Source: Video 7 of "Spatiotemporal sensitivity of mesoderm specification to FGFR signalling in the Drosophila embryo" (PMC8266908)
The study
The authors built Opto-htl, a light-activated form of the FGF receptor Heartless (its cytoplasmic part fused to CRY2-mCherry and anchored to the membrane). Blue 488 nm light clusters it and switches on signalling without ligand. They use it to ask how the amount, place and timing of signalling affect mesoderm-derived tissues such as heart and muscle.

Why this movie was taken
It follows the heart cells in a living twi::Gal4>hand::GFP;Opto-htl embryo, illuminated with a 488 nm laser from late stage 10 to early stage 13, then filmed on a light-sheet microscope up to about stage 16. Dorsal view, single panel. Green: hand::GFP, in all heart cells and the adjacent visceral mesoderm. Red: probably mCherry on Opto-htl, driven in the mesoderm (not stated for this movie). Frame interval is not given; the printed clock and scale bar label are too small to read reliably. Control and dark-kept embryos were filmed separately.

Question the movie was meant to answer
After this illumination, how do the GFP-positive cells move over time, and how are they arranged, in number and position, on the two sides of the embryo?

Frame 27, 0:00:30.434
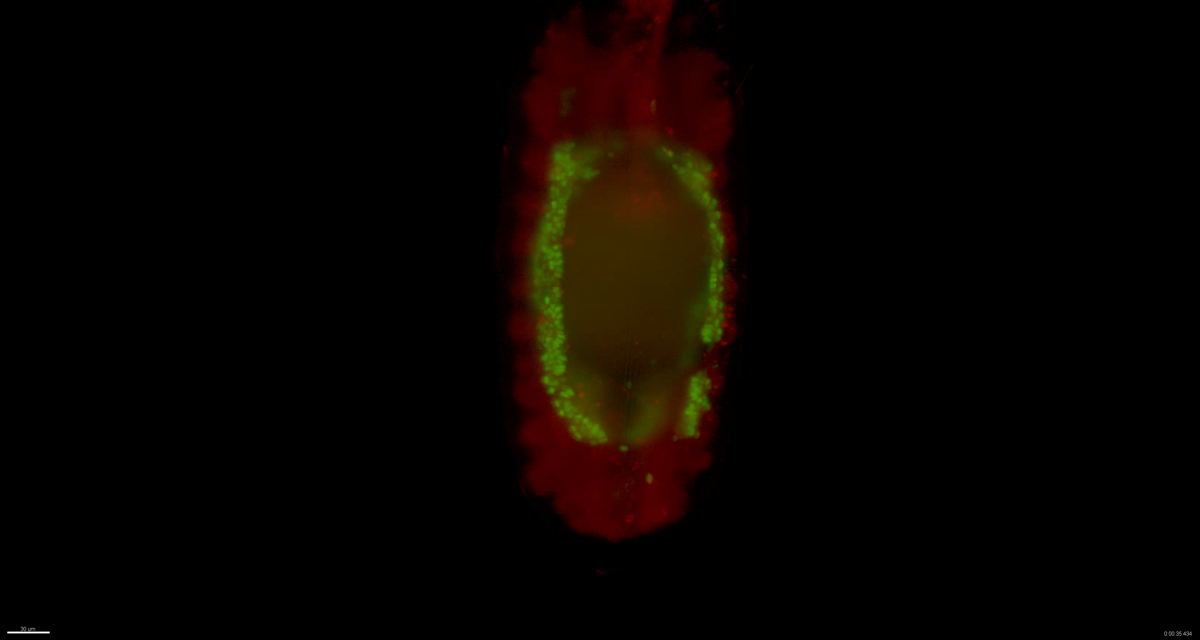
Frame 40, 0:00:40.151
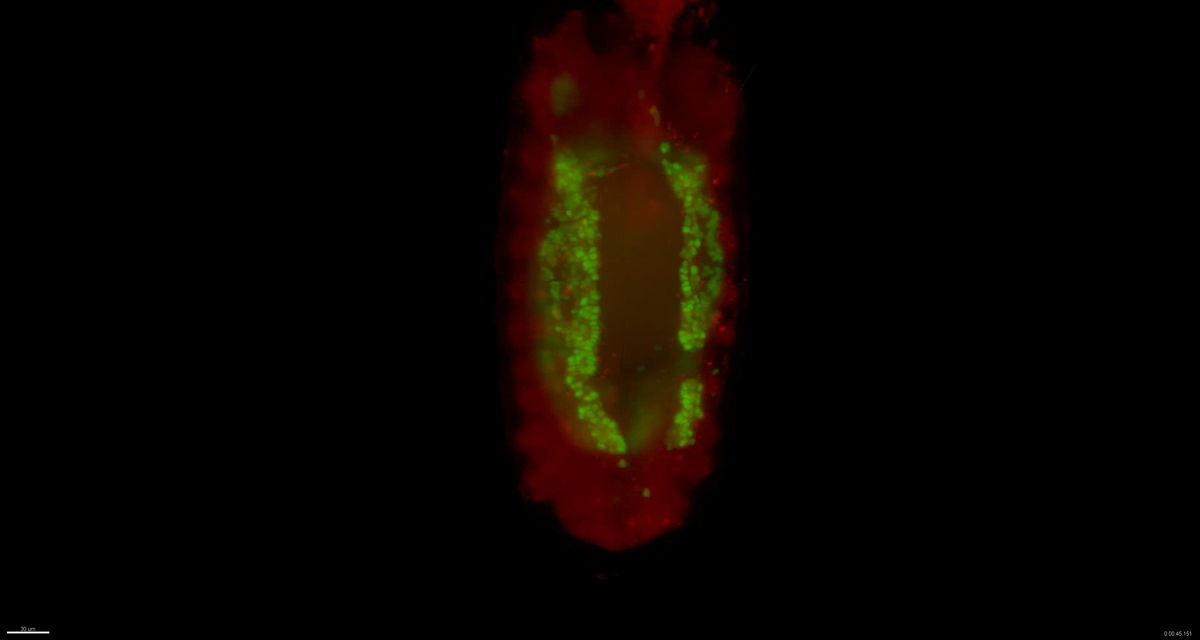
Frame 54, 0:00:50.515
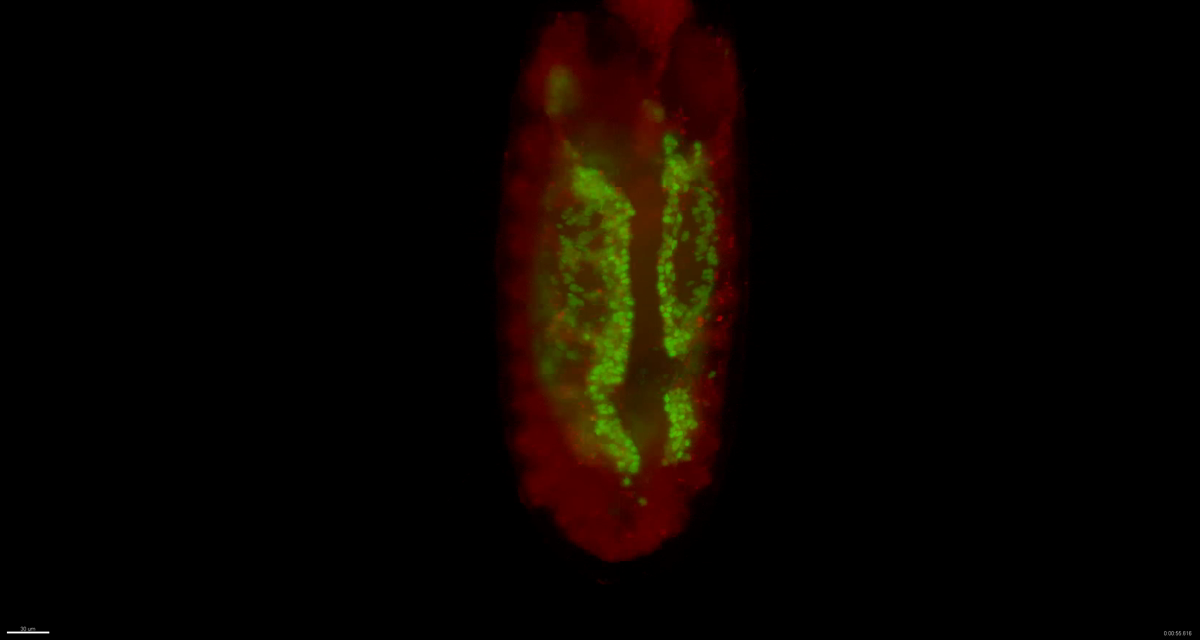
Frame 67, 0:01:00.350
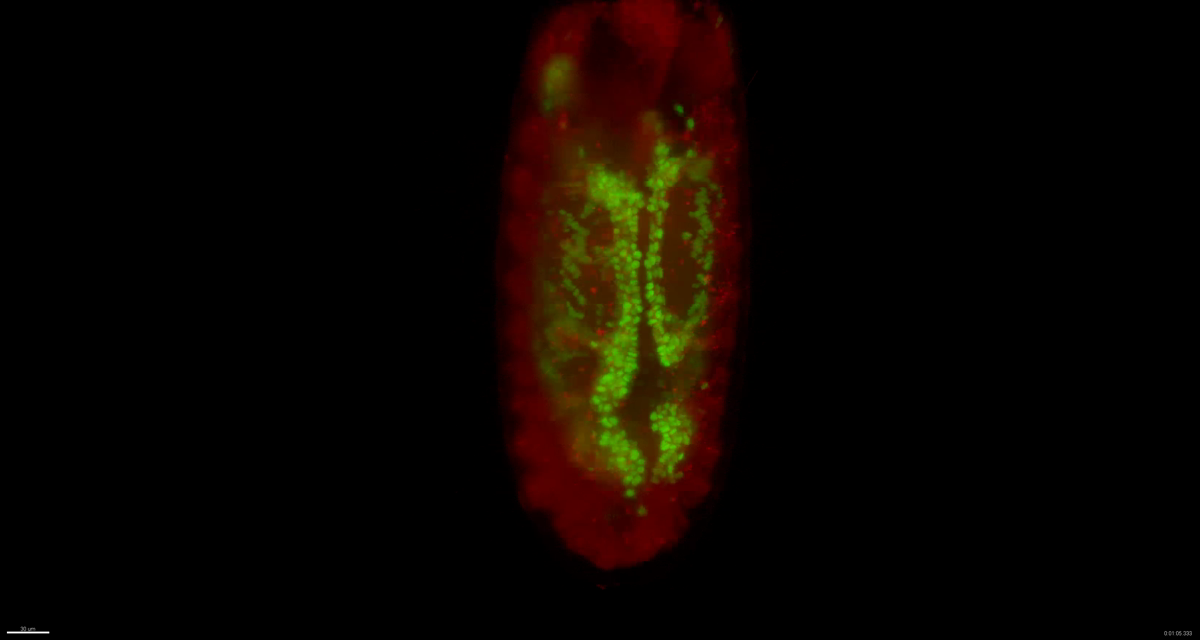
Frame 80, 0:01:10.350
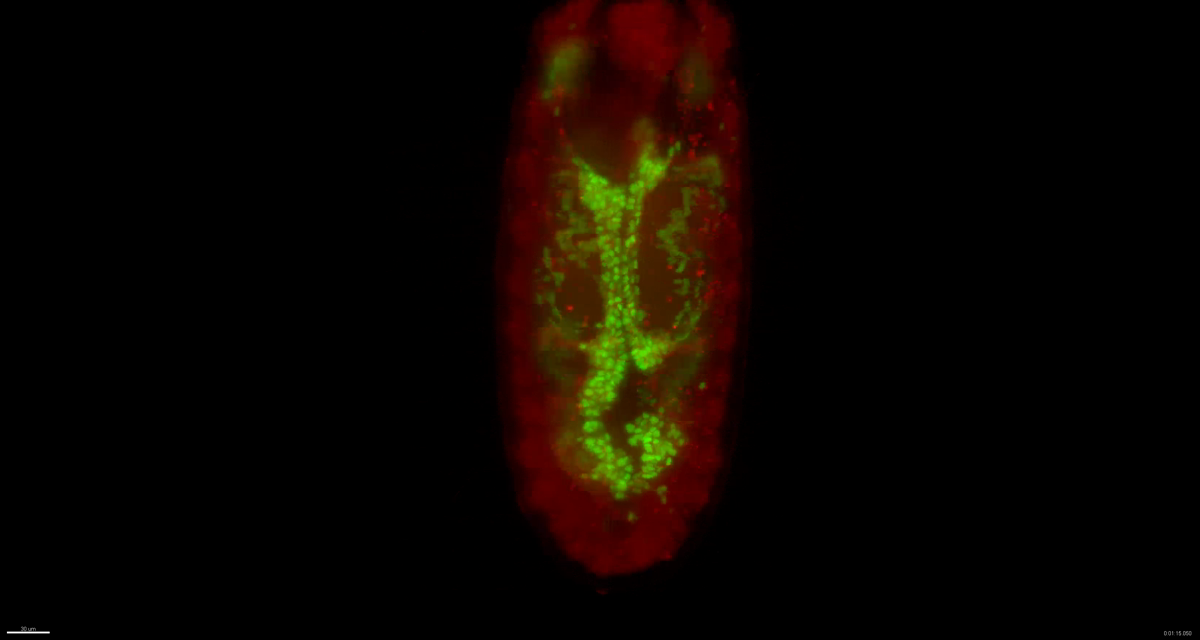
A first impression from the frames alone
The fuller row kinks and thins opposite the break before the two rows come near each other. By about frames 37–46 the fuller row already has a step at nearly the same body level as the opposite break, while the rows are still far apart. By frames 57–68 this stretch is a narrow, beaded neck close to one nucleus wide, whereas the row in front of it is several cells thick. The notes explain the bowing by missing partners, but a kink that forms before contact cannot come from failed pairing. The inference is that both sides are affected at one segmental level, severely on one side and mildly on the other. Alternatives are locally delayed epidermal closure or the normal aorta-to-heart transition.

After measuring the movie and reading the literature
Heart row kinks before the rows meet
In one fly embryo with over-activated FGF receptor, the fuller row of heart cells already has a step and a narrow stretch when the two rows are about 70 micrometres apart, but whether this narrow stretch has lost cells, or simply did not gain the extra ones, could not be settled by counting.

What could not be tested comes first. There is one illuminated embryo on film, with no marker for segment identity, cell type or epidermis, and the dark movie does not show the posterior row. The dorsal nucleus count failed where cells are packed. So the cause of the kink is inferred.

The embryonic fly heart forms from two rows of cells that meet at the dorsal midline. Here, after light-driven FGF receptor signalling, one row is broken and the other is continuous but kinked. The first reader saw the kink form before contact and inferred one segmental level affected on both sides.

The timing is right. A medial step of 12-21 um is present in 12 of 12 measured frames from 34 to 68, starting when the rows are 81 um apart (visible). Failed pairing cannot have started it. In the single control embryo, 6 of 8 usable row traces have at most 3-5 um of indentation; the other 2 have deeper values at the lymph-gland end, one as deep as the kink, and earlier control frames could not be traced. The neck is about two nuclei wide, 13-16 um, against 22-26 um ahead of it, in 8 of 8 frames from 46 to 68.

The shared level is uncertain. In frames 34-43 the narrowest part is within about 0.3 of a muscle-stripe interval of the gap centre, as the reader said, though the narrowing is then poorly localised. In 8 of 8 later frames it lies 0.6-0.9 of an interval behind, and in the lateral pair about one.

Nor is a mild loss shown. The neck's width is inside the posterior control range and the block's is above it. From the side, detected nuclei in the neck stay at 2.5-3.5 per 20 px while the block rises from 3.0 to 6.25 over five frames; the neck is already lower by the second. I favour patchy gain of heart cells, with the step at the end of a thick block, at about 50%. Late GFP onset or locally slow closure could mimic it, and a shared regional shortfall keeps about 25%.

The source paper reports variable extra cells, asymmetry, discontinuity in this movie and independent sides. Fig. 4D shows a gap with a narrow stretch in the other row, in the opposite order. Random missing hemisegments and local gains or losses are known from forkhead mutants acting through Heartless. What remains new is the pre-contact timing, in one embryo.

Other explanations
1. Both sides affected at one level, severe and mild (first reader): about 25%. For: in frames 34-43 the narrowest part is within about 0.3 interval of the gap centre, and the frame-46 edge lies at the gap's rear edge. Against: offset 0.6-0.9 interval in 8 of 8 later frames and about one in the lateral pair; row tissue opposite the gap centre is thick in those frames; neck width is within the control range. Fig. 4D, by eye, has a narrow stretch in front of a one-sided gap, the opposite order (1 embryo). A shared effect spanning adjacent segments stays open.
2. Local lag of epidermal closure or migration: about 15%. For: it is mainly the medial edge that retreats. Against: sparse cells are also seen from the side. Not testable here, no epidermal marker.
3. Normal aorta-to-heart transition: about 5%. For: position about 70-80% along the row. Against: not seen mid-row in 1 of 1 usable control. The dark movie does not reach this level.
4. Failed pairing as the origin: under 3%, since the step exists at 72-81 um; it may still deepen the later bow.
5. Projection or focus artefact: under 3%, seen from two directions.

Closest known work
PMC8266908 (opened), nearest: same embryo; extra cells, asymmetry, discontinuity and independent sides already reported. Left as new: only the measured timing (kink at 72-81 um separation) and the neck's width and level, in one embryo.
PMC4725337 (opened, passages): embryos lacking jumu and CHES-1-like, which act through Htl and Frizzled, miss all heart cells in random hemisegments; single mutants show local increases or decreases. Same: patchy number by hemisegment, linked to Htl. Differs: loss of function; the passages read describe no live row shape.
PMC6033539 (opened, passages): EGFR hyperactivation gives supernumerary cardioblasts and pericardial cells. Differs: other receptor, no kink in the passages read.
PMC11947472 (search summary only): model of heart cell matching.

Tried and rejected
A check: edge tracer with median background, noisy widths and false notches, replaced by a check. A check printed nothing. A check: nucleus detection missed many visible cells. A check: dorsal nucleus count failed in the dense block, so it supports no claim about depletion. A check: control traces in frames 33-40 unusable (6 of 6), and 2 of 8 later traces have their worst value at the lymph-gland end. Red-channel peaks fade posteriorly on the right; left-right agreement of 4-9 px rests on the last one or two visible stripes ahead of the gap, so segment identity at the neck is not assigned. Lateral stripe numbering was ambiguous; positions were compared against row ends instead. My earlier statements that the neck is 'no thinner than a normal row' because of nucleus density, that the offset is 0.6-0.8 throughout, and that the dark movie is a negative were too wide and are narrowed here.

